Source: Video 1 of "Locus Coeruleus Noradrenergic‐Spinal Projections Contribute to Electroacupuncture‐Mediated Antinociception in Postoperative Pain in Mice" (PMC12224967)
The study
The authors cut the plantar skin and muscle of one hindpaw in mice as a model of postoperative pain, apply electroacupuncture (EA) at the ST36 acupoint of the hindlimbs, and ask whether noradrenergic neurons of the locus coeruleus that project to the spinal cord take part in its effect.

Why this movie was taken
It belongs to a set monitoring noradrenaline in the lumbar spinal dorsal horn of incised DBH-Cre mice. AAV-hSyn-NE2h expresses a fluorescent noradrenaline sensor there (brighter when noradrenaline rises), filmed by a miniscope with a GRIN lens. The treatment is probably sham EA (needle inserted, no current), but the file does not say; it could be real EA (2/100 Hz, 2 mA, 5 min). Screen recording of the analysis software: left, motion-corrected fluorescence; right, DFF (relative fluorescence change); below, traces from manually drawn ROIs, displayed in full from the start. The printed clock runs to 586.5 s; no scale bar.

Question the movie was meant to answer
Does the noradrenaline sensor signal in the dorsal horn change over the recording with this treatment, and if so, when and how?

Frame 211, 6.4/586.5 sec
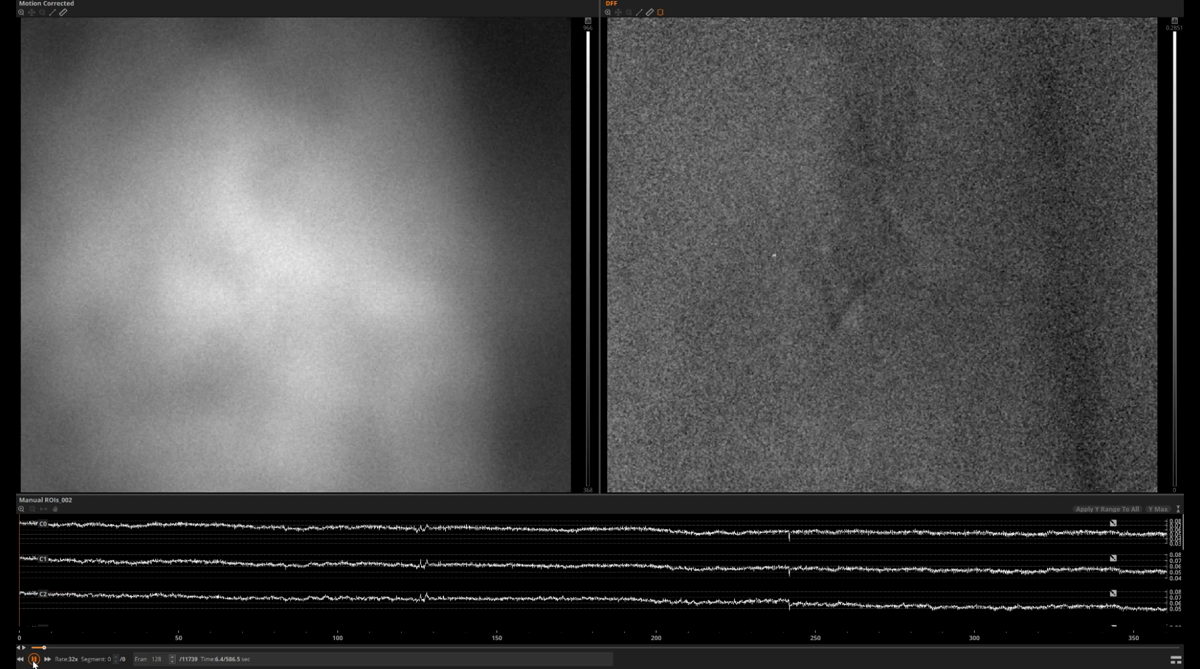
Neurons of the lumbar dorsal horn carry the noradrenaline sensor NE2h on their membranes here, so fluorescence reports noradrenaline reaching them, not their own firing. From other work, descending axons, many from the locus coeruleus, release noradrenaline here, probably largely by diffuse transmission. It dampens pain input through α2 receptors on nociceptor terminals and dorsal horn neurons [PMC6412536]; some inhibitory interneurons also carry α1A receptors, so far tied mainly to itch control [PMC7962300]. The incised paw should be sending extra nociceptive input to this circuit. The opening card names the treatment as sham EA, so the experiment asks whether needling without current leaves that descending brake at rest; a real response should appear as a broad rise lasting seconds or longer.

At 6 s the dorsal horn shows no sign of a noradrenaline surge. The sensor gives a diffuse glow without resolvable cell bodies, as expected from labelled neuropil in scattering tissue; the darker patches could be vessels or weaker expression. Relative fluorescence stands about 8% above its baseline and is uneven. A broad dark band follows the border between neuropil and its dark flank, about 0.8 percentage points below its surroundings, and a branching pair of light and dark edges lies inside the neuropil. Such paired edges fit tissue displaced from the reference position, or changing blood absorption, better than local release. The three ROI traces do not report this moment: they span only about 360 of the 586 s, and their cursor rests at trace zero.

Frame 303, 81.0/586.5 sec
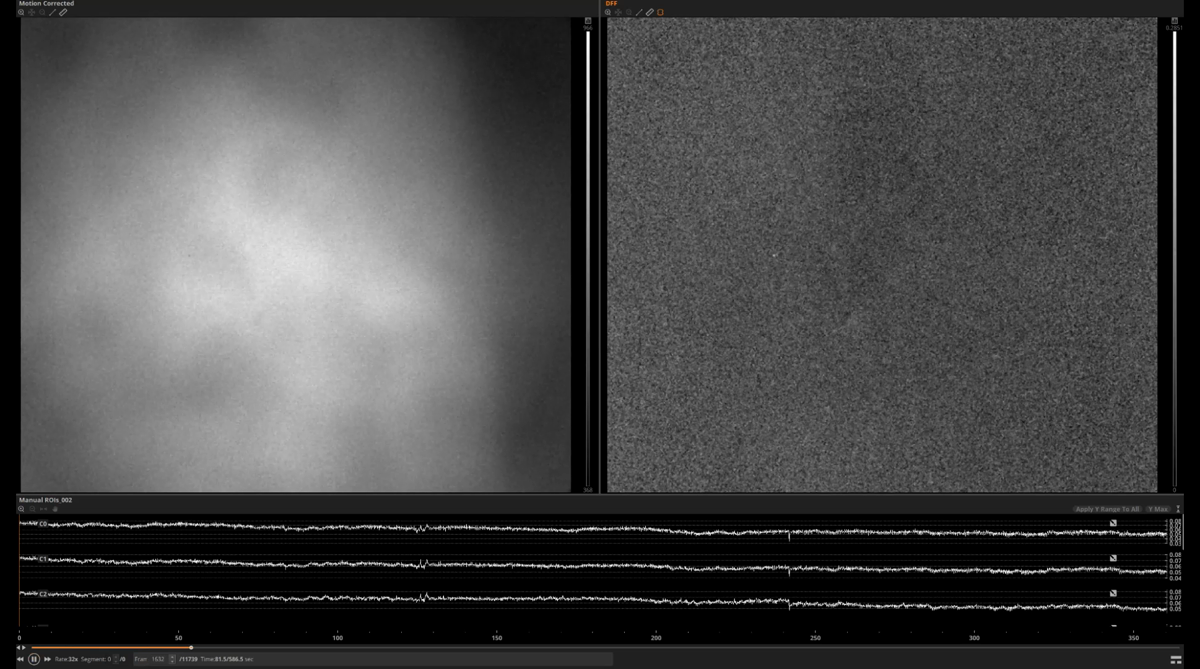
Noradrenaline in the dorsal horn shows no detectable rise over these first 81 s. No patch of sensor-labelled neuropil gains relative fluorescence; instead its centre dims slowly, from about 8.4% to 7.8%, which bleaching or a falling noradrenaline tone could explain. From other work, a related sensor rose within about 1.4 s of a noradrenaline puff in brain slices [PMC10272411], so a sizeable burst from descending axons should have shown; a small or steady tonic release could still be hidden. The ROI traces do not cover this period, because their cursor has not left trace zero.

What changes most is the tissue's fit to the reference image. The dark border band weakens, deepens again near 68 s, and is faint by 81 s. The branching light and dark edges in the neuropil weaken too but keep the same side light and the same side dark. An edge pair of this kind points to a shifting boundary, probably a vessel margin, as the cord moves or settles; changing blood volume could contribute. This supports the earlier reading against local release. If the sham needle is already in, which is not marked, it has not visibly recruited the descending brake.

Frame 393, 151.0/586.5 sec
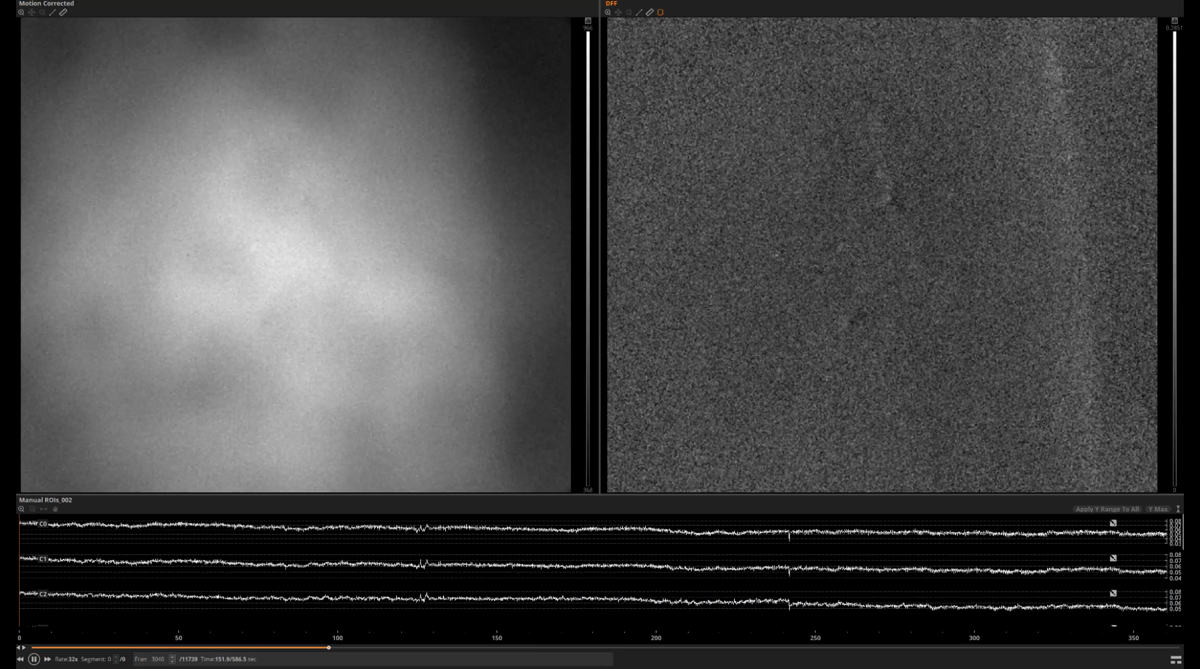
The dorsal horn still shows no broad noradrenaline rise by 151 s. The labelled neuropil goes on dimming in relative fluorescence, from about 7.8% to 7.1% at its centre, again as bleaching or a slowly falling noradrenaline tone would do. The ROI traces have not yet started, so the image itself is the only evidence here.

One region does brighten relative to its surroundings: the border between the glowing neuropil and its dark flank, dark until now, passes through zero near 100 s and becomes a narrow light band, about 0.9 percentage points up by 151 s. Noradrenaline spreading through the tissue should also lift the well-labelled centre, which it does not. The band lies where fluorescence falls off most steeply, so a small displacement of that edge would raise the signal there. The paired edges within the neuropil reverse with it: the side that was dark is now light. That reversal supports displacement past the reference position. If the dark flank is a vessel, narrowing could contribute, but that is a guess. Local release at the border is not excluded, only less likely.

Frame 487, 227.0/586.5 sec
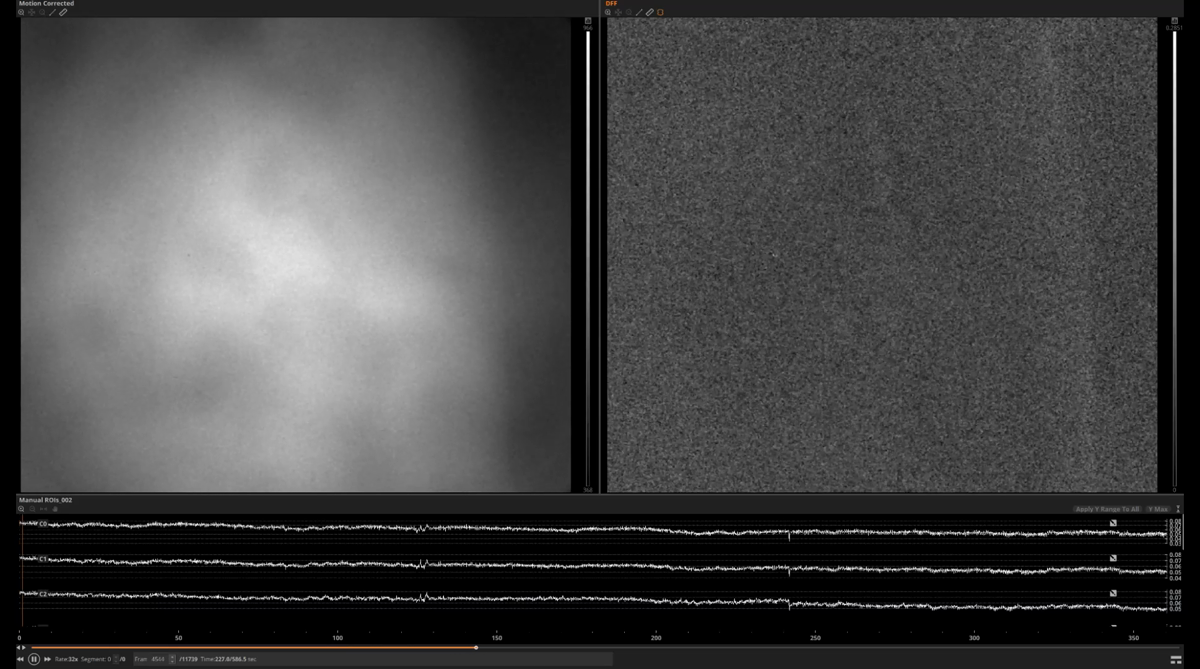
Noradrenaline in the dorsal horn still shows no broad rise between 151 and 227 s. The central neuropil keeps its pattern and holds almost level in relative fluorescence, at about 7.1% and then 7.0%, so the earlier dimming has slowed but not turned into a gain. The ROI traces only begin as this interval ends.

The border band does not simply persist; it strengthens to a peak between about 180 and 203 s, at 1.3-1.4 percentage points, then falls to half that by 227 s. Thin, branching light and dark edges in the neuropil sharpen to the same peak and weaken with it. Their shape suggests small vessels whose margins shifted or whose calibre changed, though vessels are not labelled. Because border and streaks share this time course while the tissue between them stays level, displacement, perhaps with altered blood volume, explains them better than noradrenaline release at the border.

The slower dimming could reflect bleaching levelling off or a small rise in tonic noradrenaline offsetting it; nothing here separates the two. No recruitment of the descending brake is visible.

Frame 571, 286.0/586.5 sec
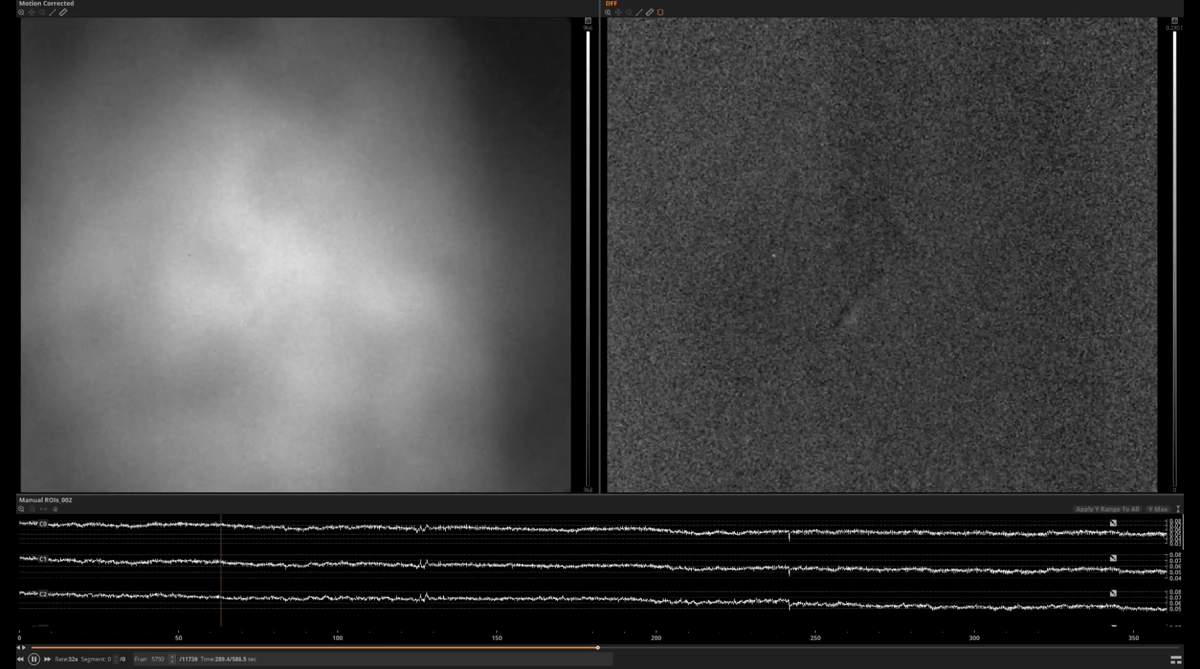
Noradrenaline in the dorsal horn still shows no surge up to about 289 s. The ROI traces now run, starting near clock 226 s: they decline slightly together, with a shared dip of about 0.2-0.3 percentage points near 260 s that recovers by about 275 s. The neuropil centre dims from about 7.0% to 6.2%.

The light border band rebuilds to peaks near 238 and 257 s, then collapses, and from about 279 s the border is slightly darker than its surroundings. The vessel-like streaks follow the same course. By 286 s the lower streak has reappeared with its light and dark sides exchanged, as they were in the first minute. Such a reversal fits tissue moving back past its reference position better than transmitter release and clearance, though vessel calibre may contribute. The trace dip falls close to the second band peak, so the same displacement probably reaches the ROIs.

The traces cover the last 360 s of the recording. Companion recordings in this set last almost exactly as long, so this is probably the analysed session; when within it the sham needle acts is not marked.

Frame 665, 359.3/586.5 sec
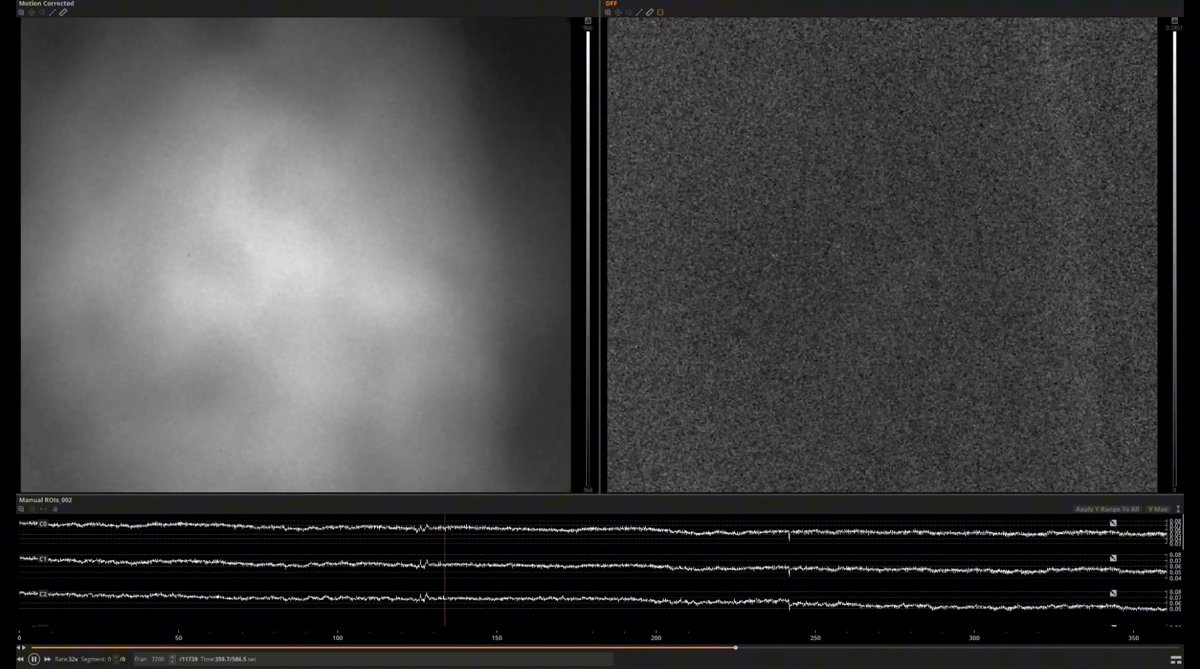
Noradrenaline in the dorsal horn still shows no sustained rise up to about 360 s. The well-labelled neuropil keeps its pattern and dims a little further, from about 6.2% to 5.8% in relative fluorescence. The ROI traces fall together between about 290 and 315 s, partly recover by 325-335 s, then dip again near 350 s. Bleaching or slowly falling tonic noradrenaline could explain the overall decline, but not these returns.

The border band returns by about 300 s, peaks near 316 s, fades by about 333 s, peaks again more weakly near 353 s and lingers. The vessel-like streak, dark on its upper branch at 286 s, turns light with the band and weakens with it. The trace dips fall at or close to the two band peaks. This repeated coupling and reversal strengthen the case for tissue displacement, perhaps with changing vessel calibre, over local release at the border, and show that the displacement also reaches the ROIs.

Near 353 s all three traces show a brief, jagged blip without a lasting step, at the second band peak. Movement is the likeliest cause, perhaps from the animal stirring. A short arousal-linked noradrenaline pulse remains possible, but not sustained recruitment of the descending brake.

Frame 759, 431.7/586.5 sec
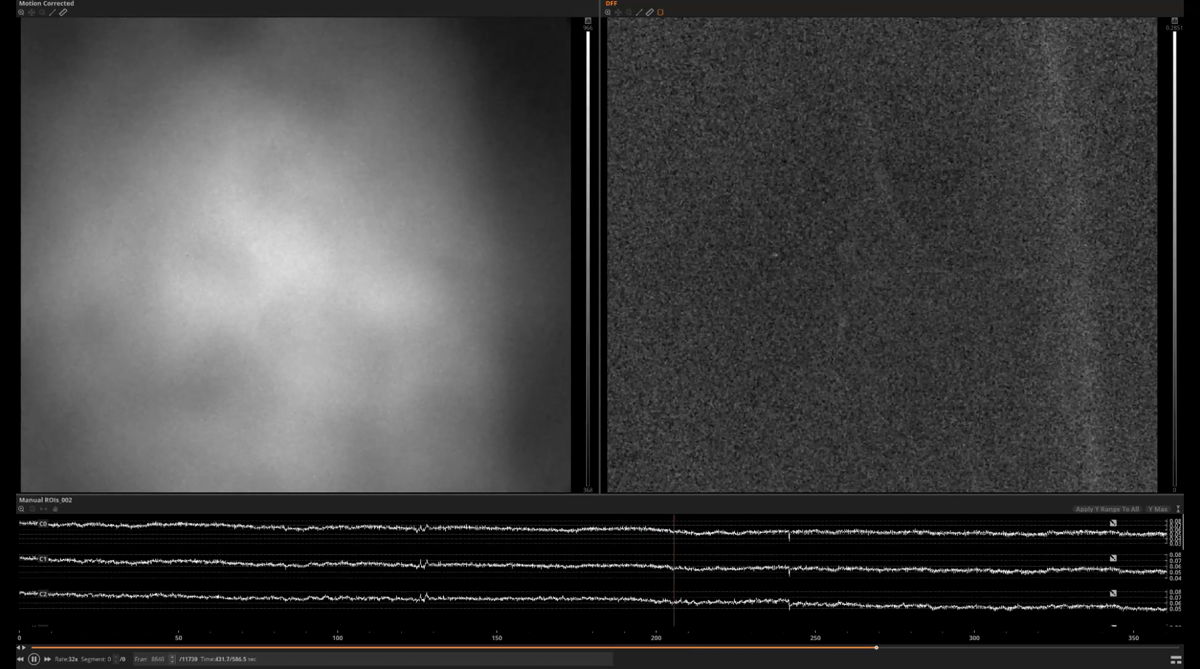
Noradrenaline in the dorsal horn still shows no surge up to about 432 s; if anything, the sensor signal ends slightly lower. The well-labelled neuropil never brightens clearly in relative fluorescence and ends near 5.4%, down from 5.8%. The three ROI traces run nearly flat, then sag together from about 420 s, by some 0.4-0.5 percentage points at 432 s.

The border band and the light, vessel-like streaks build from about 380 s, peak near 398-400 s, weaken to a minimum near 423 s and are back by 432 s. This again fits displaced tissue, perhaps with changing vessel calibre.

Two ROI traces dip by about 0.2 percentage points at the 400 s peak and recover by 406 s, as they did at earlier band peaks, so displacement reaches them slightly. The later sag is larger and includes the third trace, which had ignored the 400 s peak, but it coincides with the band's return. Displacement may therefore contribute without explaining all of it; a focus change, more blood absorption or a modest fall in tonic noradrenaline remain possible. None of these looks like recruitment of the descending brake.

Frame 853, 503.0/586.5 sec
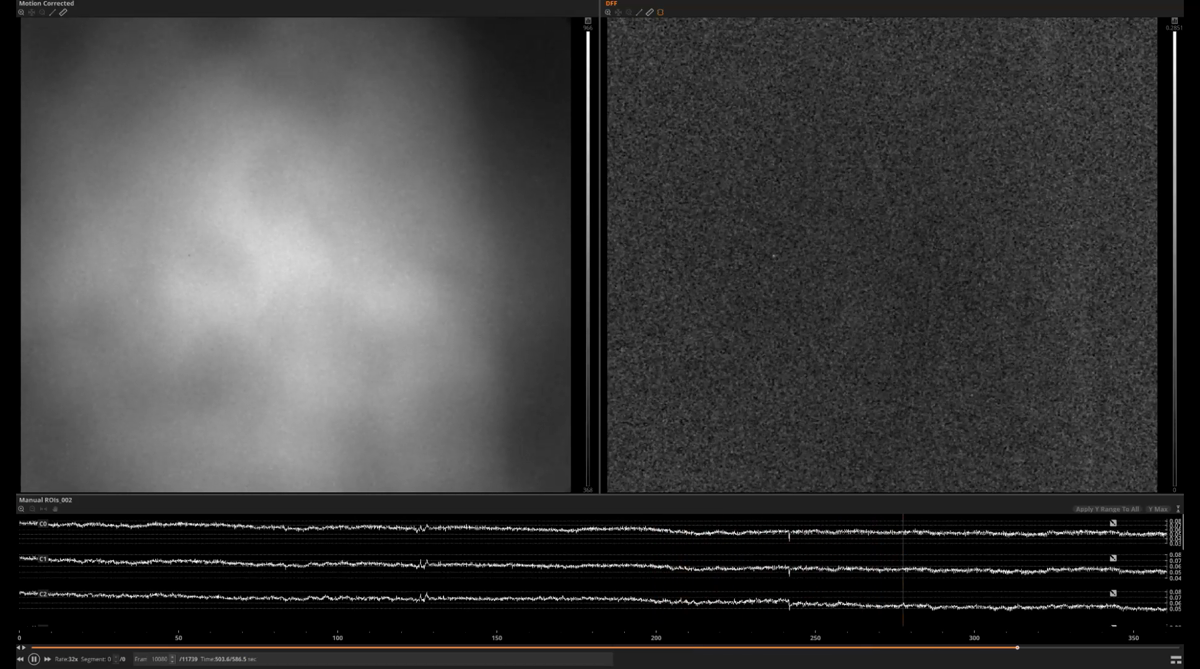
Noradrenaline in the dorsal horn shows no sustained rise up to 503 s. Instead, the sensor signal steps down: between about 467 and 473 s relative fluorescence falls across the whole neuropil, by about 0.6 percentage points in its well-labelled middle and less toward the sides, and does not come back.

The border band and vessel-like streaks build to their strongest peak near 453 s, remain at 466 s, and are nearly gone by about 472 s. At 468 s all three traces dip sharply and the third settles lower, while the first two return to their level. Because those two usually run lower when the band is light, its loss may have masked the general fall in them. Around 491 s the lower streak is faintly back in its reversed form. At these changes the border edge moves several times further than the streaks do, so the tissue is deforming, or the dark flank is changing width, rather than sliding as a whole.

A sudden movement, perhaps as the animal stirred, explains the dip, the lost band and the reversal together, and a changed focus after it could explain the lower signal. Noradrenaline clearance would be expected to fade over many seconds, but some fall in tone is not excluded. Recruitment of the descending brake remains undetected.

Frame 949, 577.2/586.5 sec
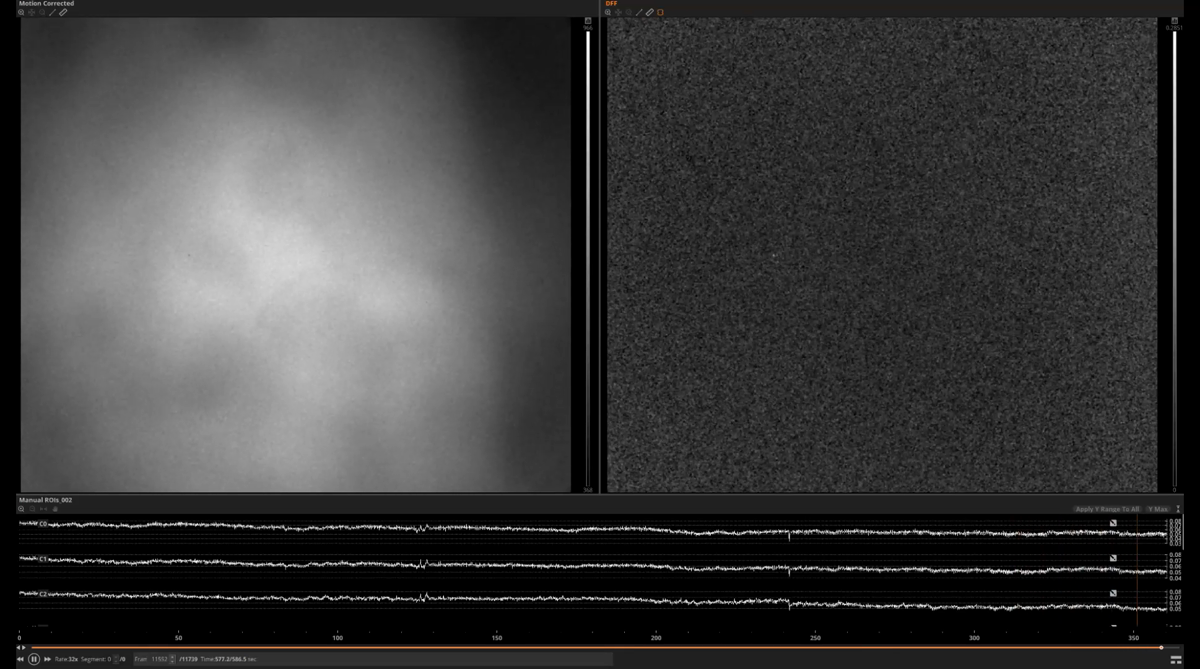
Noradrenaline in the dorsal horn shows no convincing surge up to 577 s, although the signal lifts once as a small plateau. After stepping down slightly near 512 s and drifting lower, all three ROI traces jump up within about half a second near 549 s, stay level for about 22 s and drop back just as sharply near 571 s. Relative fluorescence over the whole field moves with them, by about 0.4-0.5 percentage points, in the dark flank as well as in the labelled neuropil.

This square shape argues against diffuse release. Noradrenaline should rise over a second or more and clear over many seconds, and it should act most where the sensor is strong. A small change of light or focus, or the tissue settling briefly into another position, fits better, though the frames do not show which. The faint border band and streaks do not time it well: they build from about 535 s, before the jump, peak near 547 s and fade by about 565 s, while the plateau continues.

The traces end below their starting level near clock 226 s, through slow decline and small steps. Sustained recruitment of the descending brake is therefore not detected, as expected of the sham needling named on the opening card; a weak or slow release hidden under the decline cannot be excluded.

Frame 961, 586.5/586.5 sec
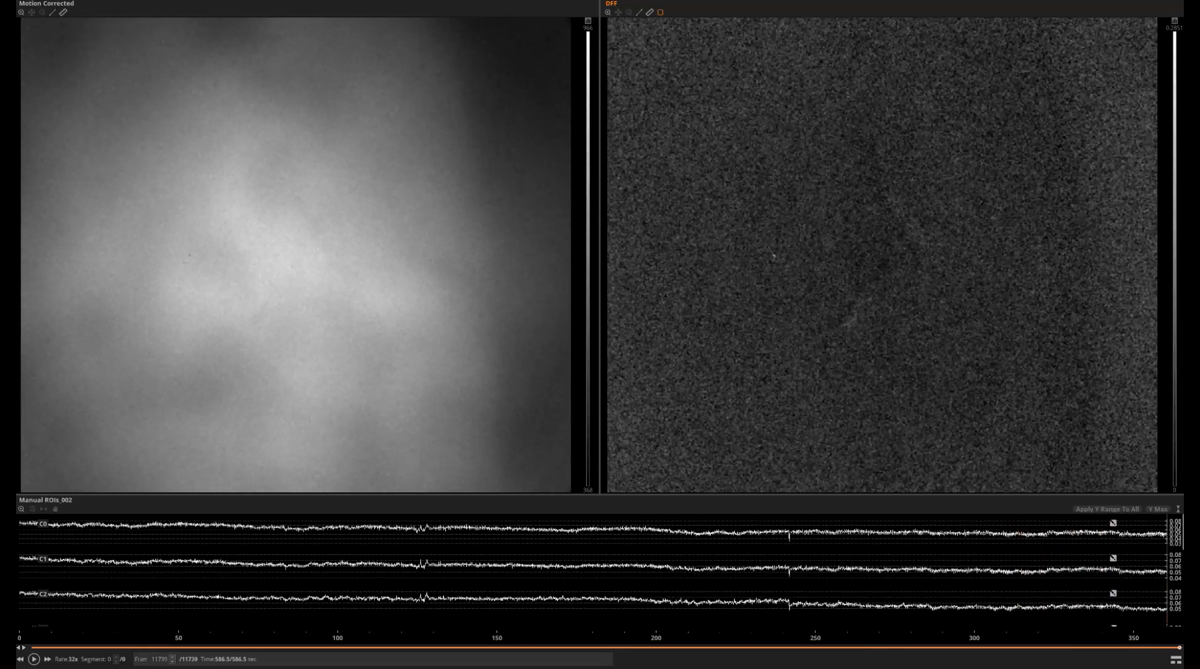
Noradrenaline in the dorsal horn shows no terminal rise. All three ROI traces stay nearly flat to the end, and the brightest neuropil gains no relative fluorescence; it dims slightly, to about 4.3%.

The tissue pattern shifts again within these last 9 s. The border darkens from about 577 s, ending about 0.4 percentage points below its surroundings, with the flank beyond it relatively lighter. A light mark appears at the foot of the lower vessel-like streak, and dark and light edges return above it. The border band has thus reversed from its usual light state, as a moving edge would; noradrenaline release alone would not produce this. The streaks have reversed with it: their faint light-dark arrangement resembles that of the first minute and of about 286 s, when the border was also dark or had lost its light band. Border and streaks therefore remain coupled, and the tissue has swung back toward its earlier position, or the dark flank has changed width; altered vessel calibre could contribute.

Over the whole recording, the sensor gives no evidence of sustained recruitment of the descending brake under sham needling. Before about 226 s only the images, not the traces, can be read, and they show no rise either. Weak release remains untested here.

